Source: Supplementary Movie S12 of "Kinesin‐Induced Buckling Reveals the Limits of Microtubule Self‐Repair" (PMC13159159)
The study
The authors use purified proteins, simulations and cell data to ask how curvature, motor movement and motor force affect the microtubule lattice and its self-repair by tubulin from solution.

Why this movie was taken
It belongs to an assay designed to separate motor force from curvature. There are no cells. A single microtubule made of purified calf brain tubulin has biotin in both its stabilised ends (GMPCPP seed and cap), which attach to streptavidin on the glass; this is meant to prevent buckling. The GDP lattice between the ends is not stabilised. Kinesin-1-GFP (truncated human KIF5B), fixed to the surface by anti-GFP antibody and active with ATP, can pull on the lattice; motors are not shown. The text links this movie to the condition without free tubulin. Magenta is fluorescent tubulin; seeds and caps were made with more label (40%) than the lattice (12%). Single panel; printed clock 0.0 to 1219.2 s (about 20 min); played at 20 fps. Scale bar 2 µm.

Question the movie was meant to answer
How does a microtubule held at both ends behave over time while surface-bound motors act on it?

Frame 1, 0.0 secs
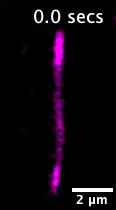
A single microtubule is intact and close to straight, with its unstabilised GDP lattice protected at both ends. Two strongly labelled segments, the upper about 1.7 µm long and the lower about 0.9 µm plus a fainter outer tip of about 0.3 µm, are the biotinylated GMPCPP seed and cap. Between them runs about 5 µm of dimmer lattice, continuous at this resolution. Its unevenness probably reflects sparse 12% labelling and noise, so a dim patch is not evidence of damage.

GMPCPP tubulin hydrolyses its nucleotide very slowly and holds its lateral and longitudinal contacts. GDP-tubulin is strained and, in other work, depolymerises quickly once an end is exposed. The middle therefore survives only while both stable ends stay joined to it. With no free tubulin, any dimer lost from the shaft cannot be replaced.

Kinesin-1, unseen here, steps toward the plus end. Fixed to glass, it would normally glide the microtubule minus end first. Streptavidin should block that gliding, so the motors' stepping would instead load the lattice, pulling on some stretches and compressing others. The test is whether such force, without strong bending, damages the shaft. Brightness alone does not tell seed from cap, so polarity is unknown. The shaft already bends slightly where it meets the lower stable segment, and one frame cannot show whether motors cause this or it was attached that way.

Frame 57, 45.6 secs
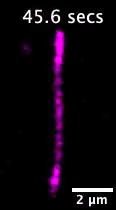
The microtubule holds for the first 45 seconds, with its GDP lattice still joined to both stable ends and neither end displaced. In other gliding assays, kinesin-1 at saturating ATP moves free microtubules at roughly 0.5 to 0.8 µm/s, which would have carried this one more than 20 µm. The biotin-streptavidin anchors are therefore probably resisting any motor pull, although the frames cannot show how many motors are engaged or how much force they exert.

The shaft dimmed briefly beside the upper stable segment at 38.4 s, but the signal was continuous again by 45.6 s. A complete break there could not be refilled without free tubulin, and the exposed GDP ends would probably have shrunk visibly in those 7 s. The dimming is best read as noise on sparse label. Loss of a few dimers would be invisible here.

The slight bend at the lower segment persists without growing, so it more likely reflects how the microtubule attached than progressive buckling.

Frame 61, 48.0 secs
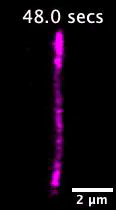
The microtubule did not visibly change over these 2.4 s: its GDP lattice still spans the two stable ends, and both ends remain where they were attached. The interval is short but informative. A freely gliding microtubule could have travelled more than 1 µm at the speeds noted earlier. In other work, an exposed GDP end typically shrinks by several tenths of a micrometre per second, so a complete break would probably have begun to open a visible gap.

The dim spots along the shaft changed position, and the weak stretch beside the lower stable segment regained signal. Without free tubulin, this cannot be repair, so it fits fluctuating signal from sparse label. The faint outer tip of the lower segment also varies, without evidence that the GMPCPP lattice is shortening. Motors may already be loading the shaft or removing a few dimers, but neither would necessarily be visible here.

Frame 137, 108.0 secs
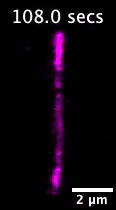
The microtubule stays held at both stable ends for another minute, and its GDP lattice shows no break that persists or widens. Neither end has slid and the shaft has not buckled, so the anchors are still probably resisting whatever load the motors apply. The slight bend by the lower segment has not grown.

The shaft now has a narrow dark spot about 1.1 µm from the upper stable segment. A similar dim spot lay there at 57.6 s, but signal ran through the region at 79.2 s. Without free tubulin, a true gap could not refill, so the earlier dimming was probably noise or sparsely labelled lattice.

The present spot is about as narrow as the microscope can resolve, so this frame alone cannot separate another fluctuation from a fresh break. Newly exposed GDP ends would probably shrink and widen it within seconds. Partial loss of dimers, leaving some protofilaments intact, could also be present but is not shown.

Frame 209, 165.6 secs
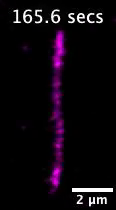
The dark spot about 1.1 µm from the upper stable segment was not a complete break: the microtubule remains in one piece, and its GDP lattice again gives signal through that region. The dimmest point lay somewhat nearer the segment, at about 0.7 µm, at 117.6 s and back at about 1.1 µm at 127.2 s, and the shaft was continuous by 146.4 s. Exposed GDP ends would probably have retreated by micrometres in that time, and without free tubulin a gap could not have been refilled.

Averaged over time, this stretch has been some 15 to 20% dimmer than the rest of the shaft from the start, so it probably holds few labelled dimers. A partial defect, with some protofilaments lost and the rest bridging it, remains possible but unproven.

Both stable ends stay in place, so the anchors still hold. The shaft and upper segment now look slightly wavy, but similar sideways offsets come and go between frames. They fit noise or small movements between attachment points better than motor-driven buckling. Nearly three minutes in, any motor force has not visibly severed the lattice.

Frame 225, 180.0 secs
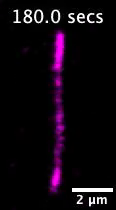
The microtubule remains in one piece, with no lasting sign that motor force has severed or displaced it over these 14 s. A narrow dim junction now separates the upper stable segment from the GDP lattice. It has been visible for a few seconds without steadily widening, so a complete break with shrinking ends is unlikely. Local loss of some protofilaments remains possible, but sparse label beside a densely labelled segment could look the same.

Near the lower stable segment, the shaft dimmed at 170.4 s and gave signal again by 172.8 s. Without free tubulin, that recovery is again better explained by fluctuating signal than by repair.

Both GMPCPP segments look brighter together, which fits a change in focus or detection rather than added tubulin. Neither segment has moved along the glass by more than its frame-to-frame jitter of about 0.05 µm, so kinesin has not pulled an anchor loose. The lower bend is unchanged.

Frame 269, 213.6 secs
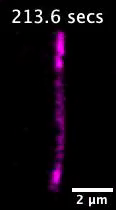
The microtubule still spans its two anchors after three and a half minutes, so any kinesin pull has neither severed the GDP lattice nor visibly dragged an end along the glass. The dim junction beside the upper stable segment, raised earlier as possible protofilament loss, gave continuous signal from 192.0 to about 201.6 s before dimming again. Without free tubulin the lattice cannot lose and regain dimers this way, which weakens the case for a large defect there. A few missing dimers would still go unseen.

The upper segment now has a small notch on one side, and the lower shaft has a similar one. Both are new in this frame and near the resolution limit, so they are probably noise. The GMPCPP lattice in particular should not erode within seconds.

The shaft keeps its shallow bow toward the lower segment. Its curvature varies slightly but does not build up, as it probably would if motors were steadily compressing a buckling shaft.

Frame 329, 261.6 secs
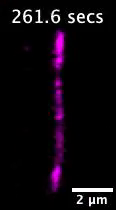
The microtubule stays in one piece and anchored for another 48 s, so any kinesin pull has still not visibly severed the GDP lattice or freed an end. The junction beside the upper stable segment went almost dark at 230.4 s, gave signal again by 237.6 s, and is now narrow and faint. With no free tubulin, that recovery cannot be regrowth. A persistently weak stretch remains possible, probably from few labelled dimers or, less certainly, some missing protofilaments.

The notch in the upper segment, which I called probable noise, has returned at about the same level at 230.4, 247.2 and 261.6 s, so it may mark a fixed, poorly labelled site or a join within the GMPCPP lattice. It vanishes in between and now lies on the opposite side, which argues against progressive erosion.

The shaft also looks patchier and has a new dim spot near its middle, but one frame cannot show tubulin loss. The shallow bow has not grown.

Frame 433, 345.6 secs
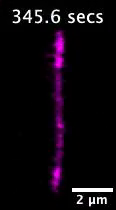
The microtubule remains whole and anchored for another 84 s, so any kinesin pull has neither severed the GDP lattice nor visibly dragged an end. The junction beside the upper stable segment carries signal at most moments. The patchiness and mid-shaft dim spot seen at 261.6 s did not develop into a lasting gap, and the shaft is now fairly even. A narrow dark spot in the lower half at 331.2 s has regained signal 14 s later, too soon for a complete break with shrinking GDP ends, and no free tubulin was present to fill one.

The upper segment's notch is back at its earlier level, but the segment was continuous from 276.0 to 304.8 s. My suggestion of a fixed, poorly labelled site or join now looks weaker, since that should stay dim, and erosion of stable GMPCPP lattice is unlikely.

The bow varies slightly without accumulating, so compression is not visibly buckling the shaft. Loss of a few dimers could still be hidden.

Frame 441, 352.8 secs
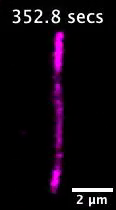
The microtubule is still anchored at both ends, but the GDP lattice beside the upper stable segment is the stretch to watch. Its signal weakened to a narrow dark band at 348.0 s, partly returned by 350.4 s, and is now faint over about 0.5 µm. Weak signal still crosses it, and the adjoining shaft has not steadily retreated. A complete break with freely shrinking GDP ends is therefore unlikely, while partial protofilament loss under motor load remains possible. Sparse label and fluctuating detection could produce the same pattern, as earlier recoveries here showed.

The upper GMPCPP segment became continuous within 2.4 s, so its recurring notch is better read as noise than as a fixed join or erosion. Neither stable segment moved consistently: their small offsets run in opposite directions and are within frame-to-frame scatter, so kinesin is not dragging an anchor loose. The shaft's bow varies slightly without building toward a buckle.

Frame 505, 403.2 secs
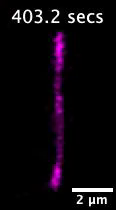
The microtubule stays whole and anchored for another 50 s, and the stretch beside the upper stable segment that I flagged did not open into a break. Its GDP lattice gave signal again by 360.0 s, dimmed to a narrow band at 376.8 s, and has been continuous since 393.6 s. With no free tubulin to refill it, this weakens the case for a large, growing defect there, although a few missing dimers would still be hidden.

Both GMPCPP segments and the lower half of the shaft are now dimmer. The upper segment was still strong at 393.6 s and keeps its length, so a loss of focus or detection is more likely than erosion of stable lattice. Gradual photobleaching may contribute, but would not explain such a sudden drop. The dim lower shaft therefore cannot yet be read as tubulin loss.

The shallow bow has not clearly grown, so any motor load is still being borne without visible buckling or severing.

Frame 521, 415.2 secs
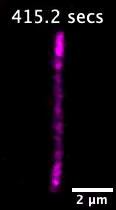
The microtubule stays joined and anchored over these 12 s, and the dimming at 403.2 s was not tubulin loss. Both GMPCPP segments and the lower GDP lattice were brighter again by 408.0 s. With no free tubulin to add, this supports the focus or detection explanation and argues against bleaching as the main cause, since bleached dye would not recover.

The junction beside the upper stable segment went almost dark in a narrow band at 410.4 s but carried signal 2.4 s later, so the lattice had not parted there. A weak spot now lies at the same junction, and another has appeared inside the upper segment, which was continuous at 412.8 s. GMPCPP lattice is unlikely to erode that fast, so the second is probably noise. A small, partial defect at the junction is still possible.

The shaft's slight bow has not increased, giving no sign that motor force is building a buckle.

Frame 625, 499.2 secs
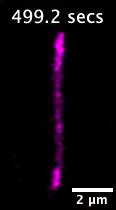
The microtubule is still one anchored filament after another 84 s, so any kinesin pull has neither severed the GDP lattice nor visibly dragged an end. The junction beside the upper stable segment was weak or almost dark at 444.0, 458.4 and 470.4 s, yet carries continuous signal now. A full break lasting that long would probably have let the GDP ends shrink by micrometres, and there was no free tubulin to refill it. Recurrent dimming of poorly labelled lattice fits better, although a small partial defect is not excluded. The weak spot inside the upper segment was gone by 429.6 s, supporting noise.

A new narrow dim spot lies where the shaft meets the lower stable segment. Averaged over these 84 s, that segment keeps its length and its inner boundary stays within about 0.05 µm, so its GMPCPP lattice is not being lost. Uneven label or detection is the likelier cause of the spot, though loss of some dimers where the shaft bends is possible. The bow varied slightly without building into a buckle.

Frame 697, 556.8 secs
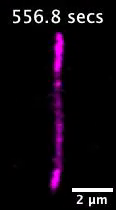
The microtubule is still one anchored filament after another 58 s, so any kinesin load has neither severed the GDP lattice nor visibly moved an end. The narrow dim spot flagged beside the lower stable segment has not opened: the shaft gave signal there by 528.0 s and now runs up to the segment. That segment keeps its length and inner boundary, so the spot was probably uneven labelling or detection rather than tubulin loss.

The lattice just below the upper stable segment dimmed at 508.8 s and regained weak signal within 10 s, repeating the reversible pattern. A brighter spot now sits about 0.6 µm from that segment. With no free tubulin it cannot mark repair, so it is probably fluctuating signal from sparse label. The upper segment is strong and continuous again, showing that its inner part, dimmer at 499.2 s, had not lost tubulin. The bow is essentially unchanged, and a defect of a few dimers would still be hidden.

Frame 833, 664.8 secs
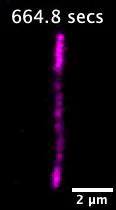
The microtubule is still one anchored filament after another 108 s, so any kinesin pull has neither severed its GDP lattice nor visibly dragged an end along the glass. The junction beside the upper stable segment was narrowly dim at 576.0 s, carried signal at 592.8 and 628.8 s, and is now almost dark over about 0.3 µm. Without free tubulin, the earlier recoveries cannot be regrowth. The present band could be the same fluctuation of sparse label, a partial defect or a fresh break, and only persistence or widening would separate them.

The brighter spot near that junction lasted until 576.0 s and was gone by 592.8 s, as expected of fluctuating signal. The shaft broke into patches at 612.0 s but was more continuous by 628.8 s, so its beaded look now is not evidence of tubulin loss. The lower GMPCPP segment keeps its length, and the shallow bow has not built toward a buckle.

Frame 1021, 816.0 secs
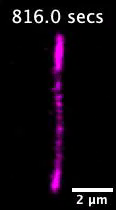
The microtubule is still one anchored filament after another 151 s, so nearly 14 minutes of any kinesin pull has not visibly severed its GDP lattice or dragged an end along the glass. The nearly dark band beside the upper stable segment was not a fresh break: the lattice gave signal there by 691.2 s. It was narrowly dim again at 715.2 and 765.6 s, and is weak but continuous now. Averaged over time this junction has stayed about 20% dimmer than the rest of the shaft without worsening, so fixed, sparse label explains it best, although a small, stable defect is not excluded.

A stretch about 3 µm from the upper segment, a little past mid-shaft, has averaged 10 to 20% weaker since about 800 s. That is close to ordinary fluctuation, so early tubulin loss there is only a possibility.

The upper GMPCPP segment showed a sharp notch at 691.2 s that was gone by 715.2 s, again fitting noise. The brighter patches in the upper shaft are new in this frame and cannot be added tubulin. The lower segment looked more tilted at 715.2 s, then straightened, so compression is not visibly building a buckle.

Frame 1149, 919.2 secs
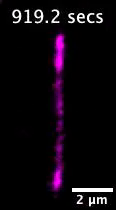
The GDP lattice is losing tubulin signal at one place while the microtubule stays joined and anchored. A stretch about 2.5 to 3.2 µm from the upper stable segment, a little past mid-shaft, has faded steadily over these 103 s. Relative to the lattice just below it, its deepest part has fallen to about 60% of its earlier level since 864 s, and the weak zone has spread toward the upper segment. A nearly dark point now appears there in about a third of frames, against a few percent earlier. The shaft on either side has changed little, so focus or bleaching of the whole microtubule cannot explain it.

Some protofilaments have therefore probably lost dimers while the rest still bridge the site, and with no free tubulin the loss cannot be repaired. The two narrow dim spots of this frame lie in this zone. In other work, local dimming preceded most breaks of microtubules under motors (PMC7611741). Kinesin pulling could remove the dimers, but spontaneous loss or photodamage could too.

The junction beside the upper segment still dims and recovers as before, without worsening. The lower GMPCPP segment shows no retreat, and the slight bow has not built toward a buckle, so the damage arises without strong bending.

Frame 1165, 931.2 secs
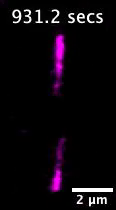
The GDP lattice has now broken at the stretch that was fading, and the exposed tubulin is depolymerising toward both stable ends. Weak signal still crossed that stretch at 926.4 s. By 928.8 s a clear gap of about 1.3 µm had opened, and it is now about 2 µm wide. Both GMPCPP segments stayed in place, so this is lost tubulin rather than two halves pulled apart. The gap contains the weakened zone at its lower side, so the gradual loss of dimers probably left too few intact protofilaments to hold the shaft together. The repeatedly dim upper junction did not fail.

The first 1.3 µm went within a single 2.4 s interval, so the weakened zone may have fallen apart at once rather than shrunk only from two clean ends. In the last 2.4 s the upper stump lost about 0.7 µm and the lower about 0.1 µm, too brief a difference to assign polarity.

Kinesin pulling may have removed enough dimers to sever the shaft without buckling, but spontaneous loss or photodamage remains possible. Without free tubulin, nothing could fill the defect.

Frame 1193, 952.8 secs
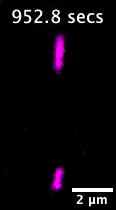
The GDP lattice has almost finished depolymerising, leaving the two GMPCPP segments and perhaps 0.1 to 0.2 µm of shaft on the lower one. Both exposed ends retreated from the break, the upper stump losing about 1.2 µm and reaching its stable segment by about 945 s, the lower losing about 1.4 µm by now. Shrinkage of the upper stump slowed sharply at that boundary, as expected where GDP-tubulin gives way to GMPCPP lattice.

Each end shrank at only about 0.06 to 0.08 µm/s, with no clear difference that would reveal polarity. In other work, GDP microtubules loosely held by stepping kinesin-1 lost their plus ends at about 0.055 µm/s, three times slower than untethered ones, although with yeast tubulin and little ATP (PMC3921467). Surface motors may therefore be slowing the loss here, though they are not seen. At this pace two clean ends would have lost only about 0.4 µm in 2.4 s, so most of the first 1.3 µm probably went as the weakened stretch fell apart.

Neither segment glided off once the shaft was gone, so the biotin-streptavidin anchors probably still hold each one against any kinesin pull.

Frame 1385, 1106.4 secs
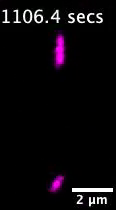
The lower GMPCPP segment has swung away from the old shaft axis now that the GDP lattice no longer links it to its partner. It leaned about 9° while the shaft was intact, about 10 to 20° from 955 to 967 s, and about 32° by 969.6 s, the last turn taking one 2.4 s interval. It has since stayed near 30 to 35° within fluctuation, so this is a reorientation rather than continued motion. It has pivoted in place instead of gliding away, which suggests it is still attached, but perhaps at few points. The intact shaft bent where it met this segment, so its tension may have held the segment nearer the axis, and kinesin pull or relaxation on the tethers could then have turned it. The motors are unseen, so the frames cannot choose.

The upper segment kept its position and orientation. The last shaft lattice left the lower segment by about 960 s. Both segments have since become slowly shorter and weaker while their outer ends stay put, the upper by about 0.1 µm. That fits slow loss of GMPCPP lattice from the inner ends exposed by the break, although bleaching or focus could add to the fading.

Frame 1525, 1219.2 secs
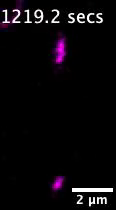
The two GMPCPP segments persist on the glass for nearly two more minutes, and neither regrows into the space left by the GDP lattice. Stable seeds readily elongate when enough free tubulin is present, so this fits the tubulin-free condition.

Both segments keep getting slowly shorter and weaker. Since the shaft was lost, the upper has gone from about 1.55 to 1.35 µm and the lower from about 0.9 to 0.7 µm, although this last frame exaggerates the upper's dimness. The upper's rate, about 1 nm/s or less, is within the 2.5 nm/s for both ends together reported for GMPCPP microtubules on kinesin (PMC3921467). Slow tubulin loss is therefore plausible, with bleaching or focus as alternatives. The lower segment keeps its tilt and does not glide away, so its tethers probably still hold.

A second labelled filament reached the field edge beyond the upper segment by about 1212 s and now reaches into the field as an arc, about 0.9 µm farther than 2.4 s ago. It is probably a free microtubule gliding and bending on active kinesin, the movie's best hint that motors on this surface work.

Overall, the anchored microtubule faded locally for about two minutes and then broke there without visible buckling. That is compatible with motor-force damage, but without a motor-free control here, spontaneous loss or photodamage remains possible.

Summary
A GDP-tubulin lattice survives here only while it is joined to stable GMPCPP segments at both ends. Biotin-streptavidin anchors hold those ends while unseen kinesin-1 should load the lattice, and without free tubulin lost dimers cannot be replaced. For about 15 minutes (0 to 926.4 s) the microtubule stayed in one piece, with neither end gliding and its shallow bow (about 0.1 µm) not growing. Most dim spots came and went, fitting sparse label and noise. One did not: from about 800 s a stretch roughly 3 µm from the upper segment faded steadily, to about 60% of its earlier level by 864 to 926 s, while the neighbouring shaft changed little.

Between 926.4 and 928.8 s the lattice broke at this stretch, opening a gap of about 1.3 µm, then about 2 µm by 931.2 s. Both exposed ends then shrank at about 0.06 to 0.08 µm/s, reaching the stable segments at about 945 s (upper) and 955 to 960 s (lower). The lower segment swung from about 9° to about 32° by 969.6 s. Both segments remained to 1219.2 s without regrowing, slowly shortening and fading.

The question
The anchored microtubule stays extended for about 15 minutes, weakens locally for the last two, then breaks there and depolymerises to its stable ends. The movie shows this course clearly: intact at 0.0, 180.0, 403.2 and 816.0 s, locally dim but joined at 919.2 s, broken at 928.8 s, and essentially only stable segments from 960 s. Breakage therefore did not require visible buckling.

It answers only partly what the motors did. Motor number and force are unseen, though a curved filament advancing in at the field edge after about 1212 s suggests that motors nearby are active. There is one microtubule and no motor-free control. Kinesin pulling could have removed the dimers, but in other work most capped GDP microtubules without motors also disappeared under fluorescence, with a lifetime of about 12 minutes, shortened to about 5 by moving kinesin-14 (Klp2) (PMC7611741). A break at 15 minutes cannot by itself be credited to force.

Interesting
1. *Local fading before the break.* The shaft lost signal at the future break site for about two minutes, as reported before most motor-associated breaks (PMC7611741). This suggests that protofilaments are lost piecemeal until the rest cannot hold. Confidence is high in the fading and its place, moderate that it is tubulin loss, low in the cause. Test by averaging signal at break sites across many microtubules, with and without motors or ATP and at varied light dose, and by adding differently labelled tubulin to mark the damage.

2. *A fast break, then slow shrinkage.* The first 1.3 µm vanished within 2.4 s, but the ends then shrank slowly. The weakened stretch may have collapsed first. Loosely bound, stepping kinesin-1 slowed GDP plus-end shrinkage about threefold, to 0.055 µm/s, in another system (PMC3921467) and may do so here. Confidence is high in the two phases, low in the causes. Test with faster imaging, varied motor density, and no-motor or no-ATP controls.

3. *The lower segment's swing.* Losing the shaft may have released tension, or let kinesin turn a segment held by few tethers. Confidence is high in the rotation, low in the cause. Sever shafts by laser with active, ATP-free or absent motors.

